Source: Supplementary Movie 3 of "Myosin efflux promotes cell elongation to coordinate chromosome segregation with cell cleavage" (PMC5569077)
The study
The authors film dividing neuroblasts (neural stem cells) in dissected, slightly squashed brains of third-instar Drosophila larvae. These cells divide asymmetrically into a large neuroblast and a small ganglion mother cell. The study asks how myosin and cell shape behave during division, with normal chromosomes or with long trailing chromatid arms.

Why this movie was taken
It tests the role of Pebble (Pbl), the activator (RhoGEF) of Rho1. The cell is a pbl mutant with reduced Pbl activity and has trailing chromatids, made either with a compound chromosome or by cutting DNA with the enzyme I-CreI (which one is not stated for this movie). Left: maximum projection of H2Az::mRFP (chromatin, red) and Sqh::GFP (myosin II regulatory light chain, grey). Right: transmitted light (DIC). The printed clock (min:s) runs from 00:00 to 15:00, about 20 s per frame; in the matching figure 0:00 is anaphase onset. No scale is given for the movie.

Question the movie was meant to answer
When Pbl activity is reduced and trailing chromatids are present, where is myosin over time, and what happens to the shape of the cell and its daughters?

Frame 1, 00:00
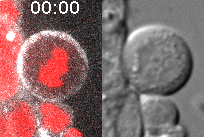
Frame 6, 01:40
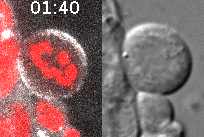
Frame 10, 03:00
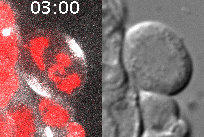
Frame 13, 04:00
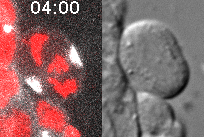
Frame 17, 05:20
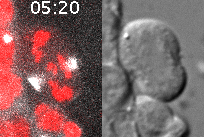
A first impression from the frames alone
The whole division axis, not only the ring, swings toward the older progeny during anaphase. Seen: the line between chromatid sets turns together with the line between the Sqh::GFP patches. By eye, the chromatid axis lies about 45 degrees from its final-like upright direction at 01:40-03:00 and about 15 degrees by 07:20. The ring turns by about the same amount and perhaps slightly later (at 05:20 the chromatids look further turned than the ring). The metaphase plate at 00:00 suggests an even more oblique starting axis. The new small daughter ends directly against the small neighbouring cells. The notes treat this as a ring pivot from unequal patch travel; joint rotation suggests the spindle or the whole cell reorients and the ring follows. Inference: late spindle cues, adhesion to earlier progeny, or passive rolling of a squashed cell could cause it. If the spindle really leads, the ring is being repositioned during constriction under low Pbl.

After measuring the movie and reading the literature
Dividing fly stem cell turns while pinching
While this fly neural stem cell divides, its separating chromosomes and its myosin ring turn together by about 30 to 40 degrees in the image, and three of four wild-type cells in the same paper turn by about 20 to 30 degrees, so the turn does not need the mutation; what drives it is untested.

What is missing comes first: no 3D data, centrosome or polarity marker exists for this movie, there is one pbl cell, and the only available test of whole-cell rolling was inconclusive. The cause of the turn is therefore untested.

The turn itself is measured. In this pbl neuroblast the line between the chromatid masses leans about 50 degrees from vertical at 01:40 and about 19 degrees at 07:20, then stays still. The line through the two myosin patches goes from 54 to 16 degrees between 02:00 and 07:20. They move together, so this is not simply a ring pivoting because its patches travel unequally. A line between landmarks outside the cell changes by about 4 degrees, although the lower neighbour's texture shifts the opposite way.

A lead by the spindle is weak. The ring trails by 4 to 7 degrees in six of six frames from 02:00 to 03:40, then the offset vanishes; at 05:20, the frame singled out, it is 2 degrees. A similar offset appears in two frames of the wild-type Movie 1 normal cell, but offsets up to 5 degrees also occur in its neighbour panel while that axis is still.

The controls matter most. Three of four wild-type cells turn by 19 to 30 degrees in Movies 1 and 4; the fourth, with trailing chromatids, turns only about 10. Low Pbl and trailing chromatids are thus not required, though whether they alter the amount is unknown. Direction does not consistently favour neighbours: in Movie 4 the normal cell's small pole swings away from the lower-left group, and no movie shows which neighbours are older progeny.

DIC texture at the periphery turns by 16 degrees while chromatids turn 17, and the method recovers imposed turns. But this fails at two-frame spacing, null pairs are noisy, and the upper daughter gives 24 degrees where chromatids give about 14. I infer that a round cell in a slightly squashed preparation elongates against neighbours and turns with its ring, at about even odds; an active spindle is not excluded.

Figures 1 and 4 show the turning without plotting it, and passages searched do not discuss it. The nearest opened result is telophase correction in mouse epidermis; worms show spindle skew, and neuroblast alignment with the last-born daughter leaves whole-cell rotation open. Seven searches found no report of this turn in larval neuroblasts. What is left as new is a modest description in four of five cells.

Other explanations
1. Spindle actively leads and the ring is repositioned: about 0.25. For: ring trails by 4-7 deg in 6 of 6 early frames here, and in Movie 1 NC ring 35 and 34 vs chromatids 29 and 26 (2 of 2 frames). Against: near the measurement limit; Movie 1 TC gives a ring offset of 0, +5 and +3 deg while its axis is still, so a positive offset can occur without turning; gone by 04:00. Not excluded.
2. Directed guidance toward the older progeny: about 0.1. For: lower pole moves from (68,76) to (58,95), beside the lower neighbour. Against: neighbour identity unknown; in Movie 4 NC the lower pole swings away from the lower-left cells. Contact alone gives the same ending.
3. Tilt or projection accounts for most of it: about 0.1. Against: two lines turn together and separation grows; but there is no 3D data, so a tilt component remains possible.
4. Stage or field rotation, or image editing: under 0.03.
5. Specific to low Pbl or trailing chromatids: under 0.05; a wild-type NC cell turns 30 deg. Whether pbl changes the amount is untested (n=1).

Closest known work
PMC6959978 (opened), nearest: mouse epidermal divisions entering anaphase oblique reorient within about 30 min ("telophase correction"), depending on contact and junctions. Same: reorientation after anaphase onset. Differs: tissue, minutes versus tens of minutes, genetic tests there.
PMC6138640 (opened): larval neuroblasts align successive divisions with the last-born GMC; authors cannot exclude that the whole neuroblast rotates. Same: cell type and neighbour. Differs: between-cycle alignment, axis scored at metaphase or telophase.
PMC7394549 (opened): C. elegans spindle skews during cytokinesis (about 37 deg in AB), linked to chiral counter-rotating flows. Same: comparable turn. Differs: organism and mechanism; division asymmetry counteracts those flows.
PMC4544045 (opened): neuroblast furrow placed by spindle and polarity, including spindle rotation experiments. Differs: no spontaneous turning in passages returned.
PMC5680339 (search result only).
Left as new: only the measured turn of chromatids and ring together in larval neuroblasts after anaphase onset, in 4 of 5 cells.

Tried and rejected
Chromatids leading at 05:20: rejected (24 vs 26 deg). Field rotation as the cause: rejected. Frame-by-frame image rotation in Movie 1: rejected. DIC rigid-rotation test: recovers synthetic turns of -12, -6 and +6 deg exactly, but on real pairs the matches are mostly 0.4-0.7, the sum fails at 2-frame spacing and the null is noisy; suggestive only. Upper-daughter DIC -24 vs chromatids about -14: disagreement not explained. Neighbour counter-rotation (+24): may be deformation by contact, not pursued. Core DIC (-56): discarded, matches 0.31-0.45.

